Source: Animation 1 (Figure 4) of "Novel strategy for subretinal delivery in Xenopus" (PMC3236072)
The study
The authors inject tracers into the optic vesicle or brain ventricle of Xenopus laevis embryos, testing these as routes to the subretinal space, the space between the retinal pigment epithelium and the neural retina.

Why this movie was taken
It demonstrates the diencephalic (brain) ventricle injection method. It is an edited film with a title card and more than one injection series. For this method embryos stand upright, head slightly protruding, in holes ("foxholes", about 1.25 mm wide) punched in a 1% agarose dish; food coloring can be added to the agarose to make the holes visible. A glass micropipette with a 20-30 µm tip, held by hand or micromanipulator, approaches the front of the head at the midline. Routine work is viewed under a stereomicroscope. The figure legend mentions microspheres; the methods describe blue food dye as a visible tracer and refer to this movie, so the tracer in each series is uncertain. Genotype, exact stage, frame interval and scale are not stated. An uninjected embryo is about 4 mm long at stage 28.

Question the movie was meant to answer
How are embryos handled and injected, and where, if anywhere, does the injected material become visible in the head?

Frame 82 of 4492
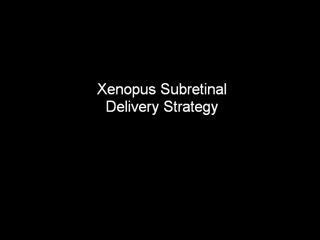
The system is the embryonic forebrain of *Xenopus laevis* and the two eyes that grow out of it. In vertebrate embryos generally, the wall of the diencephalon bulges sideways into paired optic vesicles, whose cavities stay open to the brain ventricle through hollow optic stalks. Each vesicle then folds into a two-layered cup: the outer layer becomes the retinal pigment epithelium, the inner layer becomes the neural retina, and the narrowed cavity between them becomes the subretinal space. Photoreceptors later extend their outer segments into this space, where the pigment epithelium supports them and engulfs their shed tips.

The experiment exploits that shared origin. A tracer placed in the ventricle at the midline could flow through the still-open stalks to both eyes, without a needle having to pierce either retina. Success should depend on stage, because the stalk lumen narrows and closes as the eye matures, and on the neuroepithelium holding the fluid without leaking.

The embryo's state cannot yet be judged: this frame is only a title card naming the subretinal delivery strategy, with no animal, pipette or tracer in view. It therefore provides no baseline for the embryo's stage, health or ventricle size.

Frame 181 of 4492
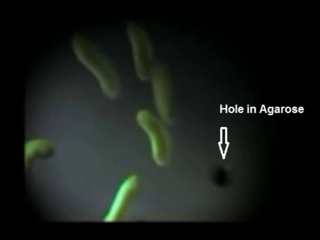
The first living subjects are about six *Xenopus* embryos lying loose on the agarose, before any is mounted. Their elongated, gently curved bodies without an obvious long tail suggest tailbud stages. By then, in *Xenopus* generally, convergent extension has lengthened the notochord and neural tube, and the optic vesicles have grown out or begun folding into cups. That would suit this experiment, since the ventricle may still communicate with the eye cavities, but the eyes and brain cannot be resolved here. The embryos' opacity probably reflects yolk platelets, which feed the cells before the tadpole can eat.

The labelled hole is much narrower than an embryo is long, so an upright embryo could be held around its trunk with its head exposed. None occupies it yet, and no pipette or tracer is visible. The uneven glow among embryos cannot be read as reporter expression or delivered tracer, because lighting varies across the dish.

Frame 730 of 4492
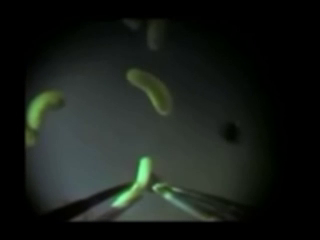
One embryo is being moved toward an agarose hole, and its body is soft enough to bend without visibly breaking. Two pairs of forceps turn it beside and across a hole, and it now has a sharp mid-body angle between the instruments. Because the bend lies where the forceps meet the trunk, it is probably passive; a muscle twitch cannot be excluded. In *Xenopus* tailbud embryos generally, the notochord stiffens the axis: its swelling cells press against a fibrous sheath, so the trunk can flex and recover. The skin epithelium, stretched by such handling, must stay sealed around the yolky tissue; no spilled yolk is visible here.

The untouched embryos keep their shapes and show no clear swimming, which could reflect anesthesia or immature motor circuits. The handled embryo brightens and dims as it is turned, supporting the earlier reading that its glow depends on lighting. It is not yet clearly upright, and no injection has begun.

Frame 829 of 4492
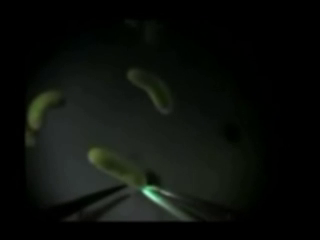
The handled embryo regains a smooth, gently curved shape once the forceps let go, so the sharp mid-body angle was a passive, reversible bend, as suspected. While briefly unheld it lies beside the hole with no obvious swimming or coiling. Elastic recovery fits a trunk braced by a pressurized notochord and the surrounding somites and matrix, although the yolky endoderm and skin probably contribute; the movie cannot separate these.

The forceps then swing the embryo around until one end meets the hole and the blunter end points away. That blunter end is probably the head, which would suit tail-first mounting, but no eye or cement gland is resolved to confirm it. The trunk now looks broader, most likely because the embryo has rolled to show its deeper flank, not because it has swelled. No leaking yolk is visible, suggesting that the skin has held. The brain ventricle remains uninjected.

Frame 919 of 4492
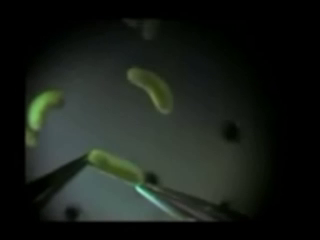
The embryo stays nearly straight as forceps touch its free end, probably the head, while its other end lies beside the hole. One instrument contacts that end, withdraws and returns; at the second contact the other briefly lets go, and the body then pivots slightly without folding. Gentle contact along the axis therefore does not buckle the trunk as the earlier cross-wise grip did, which fits a notochord and somites acting as a flexible strut, although the forces are unknown.

No coiling or swimming follows the touches. In *Xenopus* generally, touch-evoked flexion appears during tailbud stages, once Rohon-Beard neurons in the trunk and trigeminal neurons in the head connect to motor circuits. Anesthesia, immaturity or a twitch too brief to catch could each explain the stillness. The darker band along the body, probably yolky endoderm, shifts toward one edge, suggesting a slight roll. The embryo is still unmounted and uninjected.

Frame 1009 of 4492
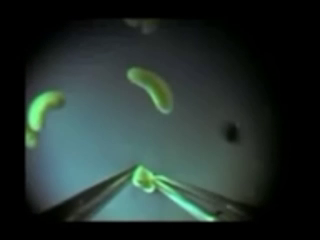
The embryo is tipped from lying flat to nearly end-on, so the axis that resisted buckling now lets it be turned as one piece. Its outline shortens progressively to a rounded, blunt form held between the forceps. This is most likely foreshortening as one end goes down toward or into the hole, because an embryo cannot contract its trunk to this extent, although some folding under the grip is possible.

By the end, the exposed end is compact and angular, with pale raised margins around a darker centre. If this is the head, the relief could come from the optic bulges and cement gland around the future face; at tailbud stages in *Xenopus* generally, the optic bulges flank the midline forebrain. Forceps indentation could look similar, so which end is up remains unproven. The simultaneous brightening of untouched embryos indicates exposure change, not tracer. No yolk spill, active movement or injection is visible.

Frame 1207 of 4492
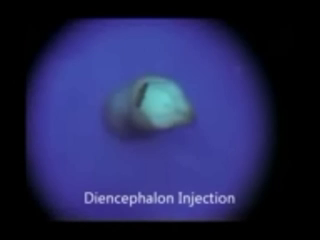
The embryo now stands end-on without being held, which settles the earlier doubt: its short, blunt outline persists when the forceps open and draw back, so it is foreshortened in the hole rather than folded by the grip. The agarose wall now probably supports the trunk, while small nudges settle or rotate the exposed end. A sealed, elastic skin would tolerate this contact; no yolk spills and no escape movement is visible.

The film then cuts to a closer view labelled diencephalon injection, which may show a different animal. A broad, pale end protrudes while a dimmer part, probably trunk seen through agarose, slants away. This end is most likely the head. The dark strip along one side could be the cement gland, the mucus-secreting organ on the ventral face in *Xenopus*, but a shadowed fold would look similar. That uncertainty leaves the forebrain midline and eye bulges unassigned. No pipette or tracer is visible, so the pale surface serves as a pre-injection baseline.

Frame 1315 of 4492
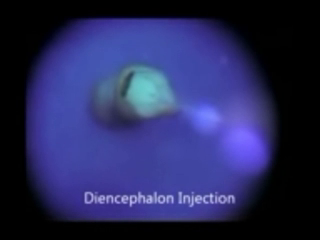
The head has reached the point of injection but shows no response yet. A pipette sweeps in and its narrow end lines up with the tapered edge of the head, opposite the dark strip. If that strip is the cement gland, which is ventral, the pipette is on the forehead side, where the forebrain lies close beneath the skin. That fits a midline approach to the diencephalon but does not prove it.

In *Xenopus* generally, the tip must cross a two-layered epidermis and then the neuroepithelium to reach the ventricle. The tight junctions of these epithelia would determine whether injected fluid stays in. No dimple or puncture is resolved, so contact is possible but entry is unproven. The bright discs along the pipette are probably defocused glare, not escaping tracer.

The embryo shifts together with a background speck, so the dish or view was moved and the animal did not swim. The head keeps its shape and pale surface, with no delivered tracer visible.

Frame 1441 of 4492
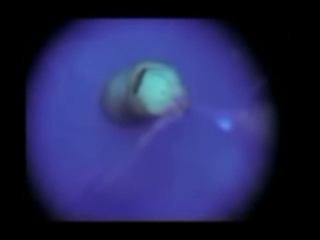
The head now has tracer-like material around it, so some of the injectate is outside the brain, whatever has gone in. A faint violet patch begins as the pipette touches and is clear at the tapered edge once the pipette pulls back. It then lies farther across the face while a faint plume grows beneath the head. By the time the pipette lines up again the patch has gone from the face, while the plume persists. A new patch appears near the tip during the second contact, and the interval ends with a long pinkish stream that starts at a stained area beside the tip.

A patch that crosses the face and disappears does not behave like fluid held in the ventricle. Dye drifting over the skin and washing away, or the defocused coloured tip crossing the view, would explain it better. The stream itself may be escaping along a puncture: the ventricle is small, so pressure would push excess fluid back out before wound edges can close. It may equally be direct discharge against the surface, because the tip's depth is hidden.

No paired eye signal appears, so passage through the optic stalks is unproven. The brief dimming affects the whole scene and says nothing about tissue. The blunter tapered edge may reflect a turned head rather than collapse.

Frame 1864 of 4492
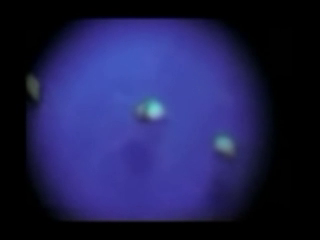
The head keeps tracer at the puncture site after the pipette leaves, so the tip probably entered tissue, although firm staining of the skin could look similar. While the pipette stays at the tapered edge, that edge draws out toward it, then the whole face tilts, deepening the fold behind it. The skin and neuroepithelium are probably gripping the tip, though a sideways push could also tilt the head. The first stream fades during this contact.

As the pipette withdraws, the face swings back and a thin strand is drawn out between the head and the retreating tip. The strand's free far end then swings round through the medium until it hangs beneath the head. This is most simply a trail of dye left by the withdrawal, not a new jet from an open wound. It stretches somewhat and its near end stays close to the head, so slow back-leak cannot be excluded. A wound could remain open this long: in *Xenopus* blastulae, superficial ectodermal wounds need about 10 minutes to close halfway, using an actomyosin cable and then crawling cells (PMC3820245).

A violet patch remains on the tapered edge, with a darker tag beneath it. The stain is confined to the entry site, so filling of the ventricle and both eyes remains unproven. The final view, at lower magnification, shows three mounted embryos and is too coarse to locate dye.

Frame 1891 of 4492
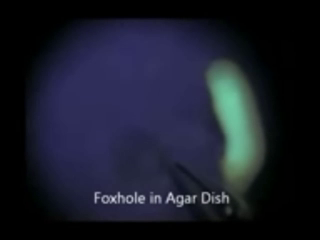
The movie leaves the injected head here, so the fate of its tracer and wound cannot be followed. It cuts to a whole, probably different, embryo lying beside an empty foxhole with no visible dye.

This embryo keeps a shallow curve while forceps work near its tapered end and then open toward the hole. Before hatching, *Xenopus* embryos grow curled inside the vitelline envelope and straighten as the notochord stiffens and the tail extends, so the curve may be left over from that confinement. A lasting bend from handling is also possible. A small shoulder on the concave side near the forceps could be the cement gland or the start of the tail, which leaves head and tail unassigned.

The embryo shows no clear swimming or coiling. Its brief dimming coincides with intense glare beside it and affects the whole scene, so this is camera exposure, not a change in the tissue.

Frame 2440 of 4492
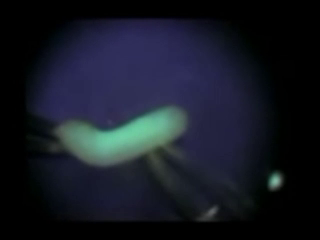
The embryo now shows which end is its head. As it rolls under the forceps, a compact dark spot appears near its rounded free end, just behind a pale, bulging tip. This is most likely the cement gland, a patch of pigmented, mucus-secreting epidermis below the future mouth, although stuck debris remains possible. A caption calls for tail-first lowering, and the forceps hold the opposite, tapered end, so the shoulder I left unassigned is more likely at the tail. A visible gland also makes the dark strip on the injected head more plausible as a cement gland.

By the end the gland has gone from view, probably because the trunk has rolled it beneath the head, and the body bends more sharply near the gripped tail. That bend is probably passive, since it follows the grip; no clear self-driven coiling or swimming appears. In *Xenopus* generally, the tail tip is still forming notochord and somites, so it may be more pliable than the trunk. The embryo is still unmounted, with no pipette or tracer visible.

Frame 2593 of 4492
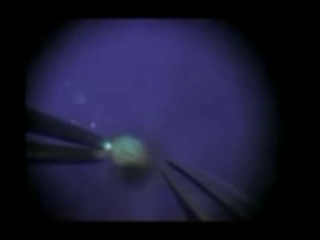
The embryo goes into the foxhole tail first, and its head is left as the only exposed part. Once the tail grip opens, the sharp bend relaxes into a smooth arc, supporting passive bending rather than muscle contraction. The forceps then steer the blunt end while the opposite end fades downward, probably into the hole. The long body curves as it is lowered, until only a short, compact head remains, still in place when one pair of forceps opens clear of it.

The exposed head has an angular outline and a faint central crease. Its corners are probably the optic bulges flanking the forebrain, pushing out the thin overlying epidermis. The crease could mark the facial midline or the stomodeum, but it may be a fold or shadow. The cement gland is not resolved, so the dorsal side stays unassigned.

Firm contact with the head draws no clear escape movement, and no yolk spills. No pipette or tracer is visible yet.

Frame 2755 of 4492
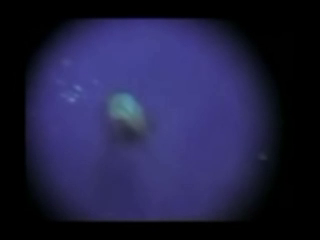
The head now stays up unaided, so the agarose around the trunk is probably carrying the embryo. With both forceps gone, it keeps its place while the dish is moved: head and nearby specks travel together, with no clear swimming or withdrawal into the hole. This stillness again fits anesthesia or motor circuits that are not yet active, and the movie cannot separate them.

The head looks longer and more slanted than when the forceps were beside it, probably because it settled or turned after release. The faint crease persists along its exposed face, which makes a temporary dent from the grip less likely. It may be the shallow groove between the paired optic bulges, where the forebrain midline lies just beneath the epidermis, although a lasting fold is possible. The dark zone below the head could be shadow, the hole or the cement gland, so dorsal and ventral remain unassigned.

No pipette, wound or leak is visible, giving this head a pre-injection baseline.

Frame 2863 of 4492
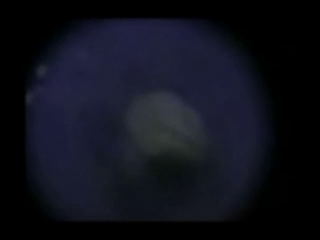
The head stays quiet and intact while it is viewed at higher magnification, so its larger size and dimmer surface come from the zoom, not from swelling or loss of tissue. It keeps the same slant, shows no clear self-driven movement, and has no pipette, dye or wound yet.

The crease blurs and then returns in the same orientation with refocusing, which supports real surface relief. It now separates a broad, rounded dome from a narrower ridge beside the dark zone. That asymmetry weakens my earlier reading of a midline groove between paired optic bulges, which should look more equal, although an oblique view could distort them. The dome may instead be forehead and forebrain, with the ridge as lower face. In *Xenopus* generally, the stomodeum, where ectoderm meets foregut endoderm to make the mouth, lies between forebrain and cement gland, so the crease could mark that region, or simply a skin fold. The dark zone is broad enough to be mostly shadow or hole, so the injection midline remains unassigned.

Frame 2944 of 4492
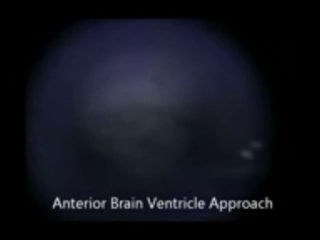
The head, possibly of a different embryo after the cut, is now presented for an anterior brain ventricle approach, and it stays still with no clear twitch or withdrawal. In *Xenopus* generally, this route suits the anatomy, because the forebrain ventricle lies behind only thin epidermis and neuroepithelium at the front of the head.

One half of the exposed tissue glows, with a fairly sharp border against the duller, creased part. That glow is present before any pipette contact is seen, and it nearly vanishes when the head is viewed larger and dimmer, so it most likely reflects lighting or tissue seen through tinted agarose. Dye delivered before the cut cannot be excluded, but the glow is not evidence of a filled ventricle or of flow into paired eyes.

The creased part may be the face, although no stomodeum or cement gland is resolved. A blurred dark shape comes and goes beside the head, perhaps the approaching instrument, without visible contact, puncture or leak.

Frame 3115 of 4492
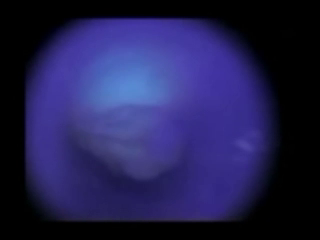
The head stays still beside what is probably the waiting pipette, and nothing yet shows that tracer has entered the brain. The glowing half flares only when the whole field brightens, which strengthens the lighting explanation. Its soft outer edge and sharp border with the creased tissue suggest trunk or back of the head seen through tinted agarose, with the creased part as the exposed face.

Refocusing resolves several folds running across that face and a rounded lobe at its free end. The lobe could be jaw or cement gland region and one fold the stomodeum, but pigment and a mouth pit are not resolved.

On the side nearest the instrument, a smooth patch becomes duller than its neighbours before the brightening, then matches the violet surroundings. It may be early tracer on or beneath the epidermis, but a defocused pipette or shadow crossing the face fits equally well. No puncture, plume or paired eye signal is visible, so ventricular filling remains unproven.

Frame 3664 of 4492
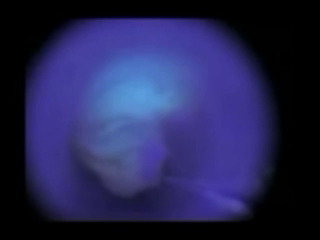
The head gains a bounded violet patch that becomes stable only once the pipette lines up with it. A captioned still names the rounded lobe at the head's free end as the optic vesicle and the shaft beside it as the pipette. I had suggested jaw or cement gland for this lobe; the label favours the eye bulge, though its cavity cannot be seen. The still looks out of sequence, because it matches the later aligned view and the film returns to a head without a traceable shaft, so it does not show when tracer arrived.

The early patch is not durable. It lies on the side nearest the defocused instrument, then fades almost completely and uncovers pale skin while nearby folds stay sharp. A tinted, defocused tip or dye loose on the surface therefore explains that first patch better than a filled ventricle. A smaller patch then returns, changes outline, and grows stronger beside the labelled lobe as the shaft comes into line with the edge. After that it changes little while the pipette stays.

The settled patch has a smooth border and no plume, which would suit fluid held in the forebrain ventricle or an optic vesicle by the neuroepithelium's tight junctions. Dye beneath the epidermis or the nearby coloured tip could look the same. The head's turn is probably a passive push from the pipette. The patch is single, so spread to both eyes is not shown.

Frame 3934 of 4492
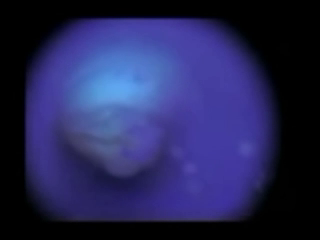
The head keeps its tracer after the pipette shaft can no longer be traced to it, so the violet patch does not depend on the tip being there. The patch turns from a narrow strip at the edge into a broad, rounded area as the head rotates back. This is probably passive release from the pipette's push, so the broader patch need not mean more filling.

No plume like the first head's is visible, even as head and dish are later moved. That favours fluid held by a closed epithelium, most simply the forebrain ventricle, whose neuroepithelium and overlying skin may have sealed around the small puncture. Dye under the epidermis would also persist, and a dilute leak could be missed against this background.

Late on, the patch becomes uneven, with a paler centre and darker margins on the side toward the facial folds. Ventricular fluid entering the optic stalks could look like this, but so could tissue relief or refocusing, and two separate eyes are not resolved.

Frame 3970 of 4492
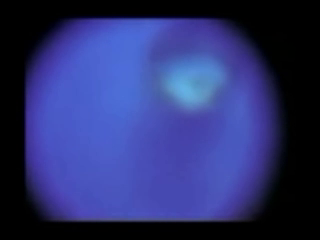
The injected head holds its tracer to the end of this view, with no plume beside it as the magnification falls. The violet patch stays at the same site next to the facial folds, which still fits fluid retained by a closed epithelium, although a faint leak would now be hard to see. The darker margin toward the folds persists briefly before detail is lost, so refocusing alone explains it less well. It is still not two separate eyes, and passage through the optic stalks remains unproven.

A probably different embryo then appears, with its compact head protruding from a foxhole whose empty part forms a dark crescent behind it. The exposed face is bright and has no obvious violet patch, which supports brightness being lighting on tissue rather than delivered tracer. A small dull centre could be the stomodeum or a fold, and it blurs as the view enlarges. No self-driven movement, puncture or leak is visible, so this head probably serves as a new pre-injection baseline.

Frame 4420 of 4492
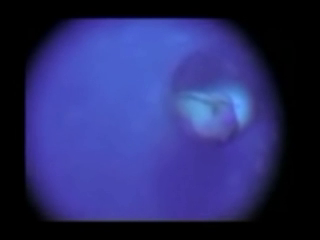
The third head takes up or is coated with tracer where the pipette meets it, but its baseline face was free of obvious violet. Refocusing first shows that the dull centre is real relief at the end of a long fold, so a stomodeum or skin crease remains possible. A compact violet spot then appears within the face, beside that dimple, before the shaft can be traced to the head. It broadens toward the edge as the shaft comes into line. It could be tracer in the tissue, dye on the skin or the coloured, defocused tip itself.

As the pipette presses in, the face turns away and a deep cleft opens beside it. The soft epidermis and neuroepithelium are probably yielding to the push. Meanwhile the spot gives way to a fainter, broader tint, which could mean tracer spreading in a cavity or under the skin, or simply a changed viewing angle.

After withdrawal the face swings partly back and a narrower cleft remains. Violet stays in two places, a spot beside the cleft and a broader tint along the lower lobe, while the opposite side of the face keeps its earlier colour. The tint is therefore neither the pipette nor a change in lighting. The lobe sits at the head's free end, like the one labelled optic vesicle in the previous head, so tracer in or over one vesicle is plausible. Reflected background on a turned, curved surface is an alternative. No plume or paired eye signal is visible, and subretinal delivery is unproven.

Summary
In vertebrates generally, the optic vesicles bulge from the diencephalon, and their cavities later narrow into the subretinal space. Ventricular tracer could therefore reach both eyes while the optic stalks remain hollow. The movie (in frame numbers) shows what the embryo tolerates on the way there. The first embryo bends sharply under forceps (730), recovers on release (829), and stands unheld in its hole (1207), consistent with a flexible trunk stiffened by the notochord. The first injected head, possibly another animal, meets the pipette at 1315 and has a tracer-like plume by 1441; a violet patch first crosses its face and disappears. Withdrawal leaves a stained entry site and draws out a strand of dye (1745-1825). A further embryo goes in tail first (2440-2593). In the second injected head an early patch is lost (about 3320), and a new one strengthens as the pipette lines up (by 3425). This one persists without the pipette or a visible plume (3729-3970), which fits fluid held by closed epithelium. A third head yields to the pipette and keeps a violet tint beside a cleft and along its lower lobe (4153-4420), and a closing caption names this an optic vesicle fill (4425 to the end). No clear self-driven movement is visible.

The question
The movie answers the question partly. Handling is clear: forceps turn the embryo, lower it tail first and leave the head exposed (730-1207, 2440-2755). Injection is shown by pipette approach and contact (1315-1737, 3425-3713, 4217-4377), although the tip's depth is never visible. Tracer-like material lasts after withdrawal in three heads (1745-1825, 3729-3970, 4385-4420), always near the pipette site, with clear escape into the medium only around the first. The film's labels place an optic vesicle at the rounded lobe of the second head (3121-3193, a still that seems out of sequence) and a filled optic vesicle at the lower lobe of the third (4425 onward). The lasting violet beside and on these lobes agrees with the labels, but dye under or on the skin remains possible. Only one side is ever tinted, so filling of both eyes is not shown, and subretinal delivery is not shown. The tracer's identity, embryo stage and later fate remain unknown.

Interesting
1. Escape of tracer differs between heads: the first has a long plume during contact (by 1441), while the second keeps its patch without one (3729-3970). The first head's later strand is probably a withdrawal trail, so an open, leaking wound is not established. Puncture size, injected volume or discharge outside the tissue could explain the difference. Confidence is moderate for the difference and low for the cause. Fixed-volume dextran injections, with timed imaging of leakage and wound-edge actin, would test it.

2. The third head's lower lobe turns violet while the opposite face keeps its colour (4129 against 4417), and the film calls this a filled optic vesicle (4425). The second head's patch also lies beside its labelled vesicle and becomes uneven late (3934). Fluid in one vesicle, dye under the skin or reflection on a turned surface could explain this. Confidence is moderate for the tint and low for its depth. Fluorescent dextran followed by confocal sections across stages would show whether the vesicle lumen is filled and the stalks are open.

3. The third head folds beside the pipette, and the cleft narrows only partly after withdrawal (4420). Slow viscoelastic recovery, tissue injury or an incompletely reversed turn could explain this. Confidence is moderate for the persistent cleft and low for the mechanism. Calibrated indentation, longer recovery imaging, histology and a myosin inhibitor would separate these.

